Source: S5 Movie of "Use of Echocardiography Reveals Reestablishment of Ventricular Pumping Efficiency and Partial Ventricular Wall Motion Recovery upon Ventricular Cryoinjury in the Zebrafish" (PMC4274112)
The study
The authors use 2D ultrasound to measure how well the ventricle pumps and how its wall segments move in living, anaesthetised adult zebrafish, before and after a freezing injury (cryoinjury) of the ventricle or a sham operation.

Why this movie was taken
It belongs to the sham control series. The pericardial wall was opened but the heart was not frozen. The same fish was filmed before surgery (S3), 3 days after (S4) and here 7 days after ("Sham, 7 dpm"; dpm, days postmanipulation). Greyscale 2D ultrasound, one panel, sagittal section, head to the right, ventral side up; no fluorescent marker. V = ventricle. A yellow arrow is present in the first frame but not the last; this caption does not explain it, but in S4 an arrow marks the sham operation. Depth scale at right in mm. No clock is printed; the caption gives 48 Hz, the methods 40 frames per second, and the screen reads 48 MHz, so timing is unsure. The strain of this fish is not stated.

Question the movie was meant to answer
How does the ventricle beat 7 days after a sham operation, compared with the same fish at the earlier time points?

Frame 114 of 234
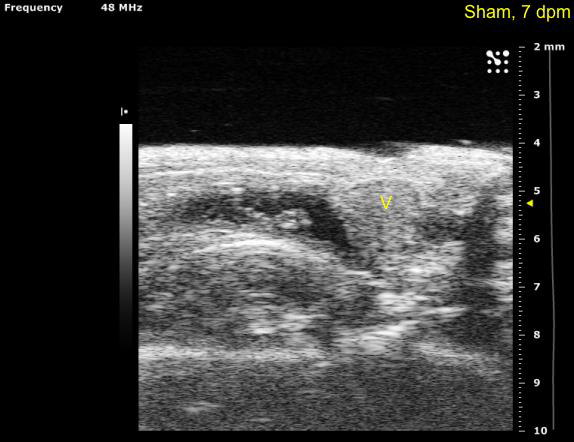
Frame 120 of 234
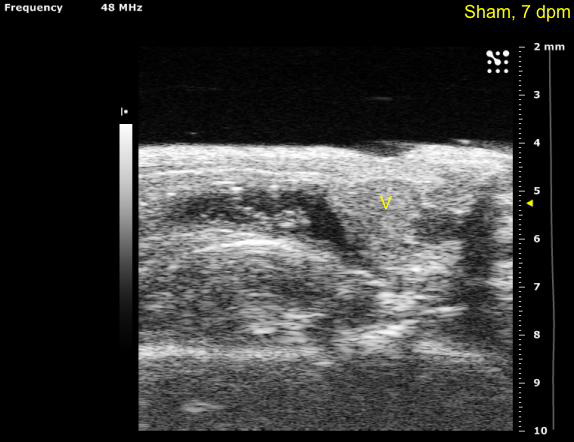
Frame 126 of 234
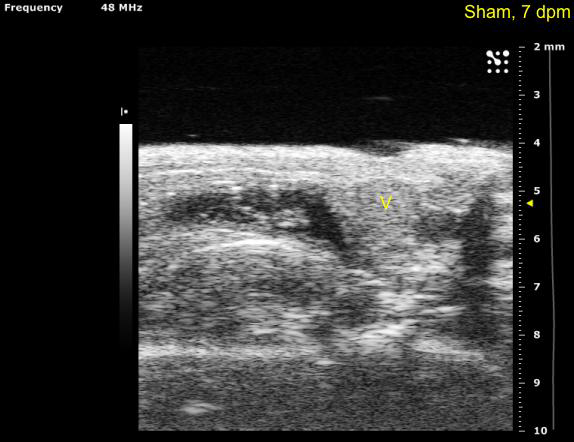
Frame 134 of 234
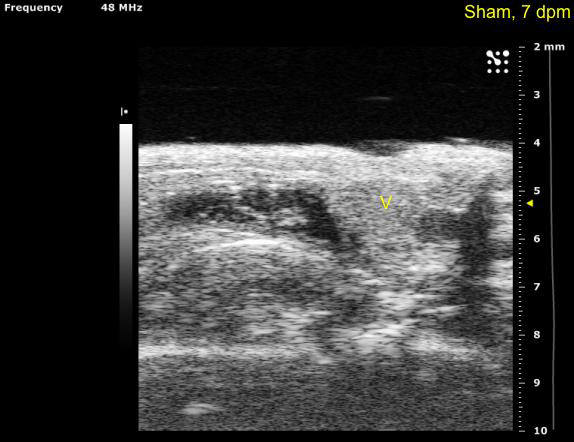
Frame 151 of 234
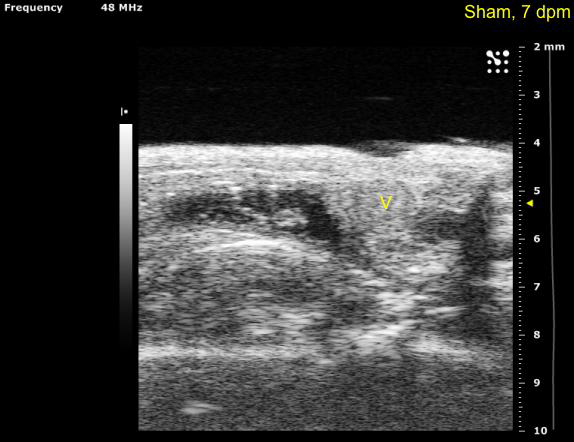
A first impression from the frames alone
The bulbus probably darkens and enlarges during ventricular filling, before fast outflow begins. Seen: the chamber is greyer and poorly outlined late in the pause (frames 100-107 and 193-199). It is clearly darker and sharper by frames 120-134 and 206-220, before the sustained headward streaming that starts near 136 and 222. The section measurements in the notes agree: about 0.33 mm² near frame 185, but about 0.39 at the third outflow onset; smallest near frames 95-105, but about 0.43 at the second onset. Known: an elastic bulbus should expand during ejection and recoil between beats, so expansion before ejection is not the simple reservoir picture. Inference: the filling ventricle may stretch or reorient the bulbus, blood may leak or be pushed through the ventricle during atrial contraction, blood may return from the ventral aorta, or darkening may enlarge only the apparent outline. The shift occurs in both fully filmed pauses. In the third beat it precedes the body-wall drift, so regional motion is not the whole explanation.

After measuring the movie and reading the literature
Heart outlet chamber does not reliably swell early
The dark outlet chamber of this fish's heart darkens before outflow in only one of three filmed beats, there starting before filling, and its dark area and walls do not reliably grow during filling, so early swelling is not supported; whole-body movement is the likeliest cause of the impression.

The teleost bulbus should swell as the ventricle ejects and recoil between beats (PMC8596013). The first reader saw the presumed bulbus darken and enlarge earlier, during filling. The tests needed are area and wall position during filling, and filling separated from body movement. Doppler, ECG and a second plane are missing, so cause remains untested.

Two rhythms run in S5. The whole field shifts slowly, restarting near frames 108 and 211. The heart fills near 19, 119 and 202 and ejects near 39, 139 and 227. Movement leads filling in beats 1 and 2; filling leads in beat 3, the only filling nearly free of movement.

Core darkening before outflow is clear in 1 of 3 beats. In beat 2 brightness falls from 84.3 to 75.6 before filling. In beat 1 it is 83.7 before and 84.4 in early filling; in beat 3 it is 83.1 and 84.5. In beat 3 a later fall, from about frame 218, does precede outflow, but follows movement onset. The dark area below 105 shows no growth into early filling in 3 of 3 beats (0.435 to 0.420, 0.446 to 0.443, 0.424 to 0.383 mm²). A stricter threshold gives a small rise in two beats, so area depends on the threshold. Tracked walls show no reliable widening, but are noisy. What is seen before the movement in beat 3 is a sharper caudal outline as the bright ventricle base moves headward.

In S4, the same fish at 3 days, movement and heartbeat are far apart. There 2 of 2 movements give the darkest and largest chamber (core 85 and 84 against 94 in quiet frames), and core brightness follows displacement with r=0.86, unmatched by circular shifts. Filling frames are slightly darker, without growth at the middle threshold.

Results against a simple movement account must be stated. At equal displacement in S5 only 1 of 3 beats is dark; the correlation is 0.56, reached by 6.5% of shifts; the flow index correlates better (0.66); areas do not follow movement consistently; S3 area follows nothing. Core darkening at outflow occurs in 3 of 3 S5 beats, which also fits ordinary flow or expansion, but coincides with peak movement.

I conclude that early enlargement is not supported (about 85%) and that movement is the likeliest source of the impression (about 60%). Ventilation and out-of-plane shift are inferred. This covers one fish: three beats in S5 and two movements in S4. All five source figures were viewed; none measures the bulbus over time. PMC5278526 is the nearest opened work; nothing biologically new remains.

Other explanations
1. Real bulbus expansion in filling (leak, through-flow, return flow). For: brief speckle motion at filling onset; level-95 area rises in 2 of 3 beats; S4 area below 93 is 0.296 and 0.319 in filling against 0.271 quiet, though movement has not fully ended. Against: no growth below 105 or 120 in 3 of 3 S5 beats. About 7%.

2. Filling ventricle stretches or reorients the bulbus. For: its base moves headward. Against: that shortens the visible chamber. About 5% as a cause of enlargement.

3. Blood echo or flow sets brightness, with ordinary expansion at outflow. For: core darkens at outflow in 3 of 3 S5 beats and follows the flow index (0.66); edge-fitted height peaks in outflow. Against: outflow coincides with peak movement in 3 of 3 beats, and in S4 0 of 2 outflows darken the core as the movements do (94, 92). About 20%.

4. Ventilation really distends the bulbus. For: in S4 the tissue gap widens 2.5 px in 2 of 2 movements. Against: no clear widening in S5; tilt gives the same. About 8%.

5. Gain change: little change in surrounding tissue. Unlikely.

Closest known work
Nearest opened: PMC5278526 (passages): adult zebrafish echocardiography, outflow to the bulbus in ventricular systole, bulbus called a reservoir, gill ventilation kept in underwater scanning. Same organ and method; passages read give no bulbus time course. 

PMC4390243 (passages): images after operculum movement declined; bulbus seen in long axis; no bulbus timing in passages read. 

PMC8596013 (passages): trout bulbus expands with systolic blood and recoils; ex vivo. 

PMC13125888 (abstract only): chronic bulbus dilation in mutants. 

Left as new: nothing biological; only that body movement and threshold choice can mimic early swelling in this fish's movies.

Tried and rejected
My first account, that darkening follows movement in S5, was too strong: beat 1 and equal-displacement frames contradict it. Connected-component areas jumped with speckle. Edge fits at x 422-446 jumped between layers. Tracking at x 430-450 had low correlation (about 0.56). S3 area was flat even after moving the window off most of the lettering. Searches 20-22 and 24-26 gave no direct match.

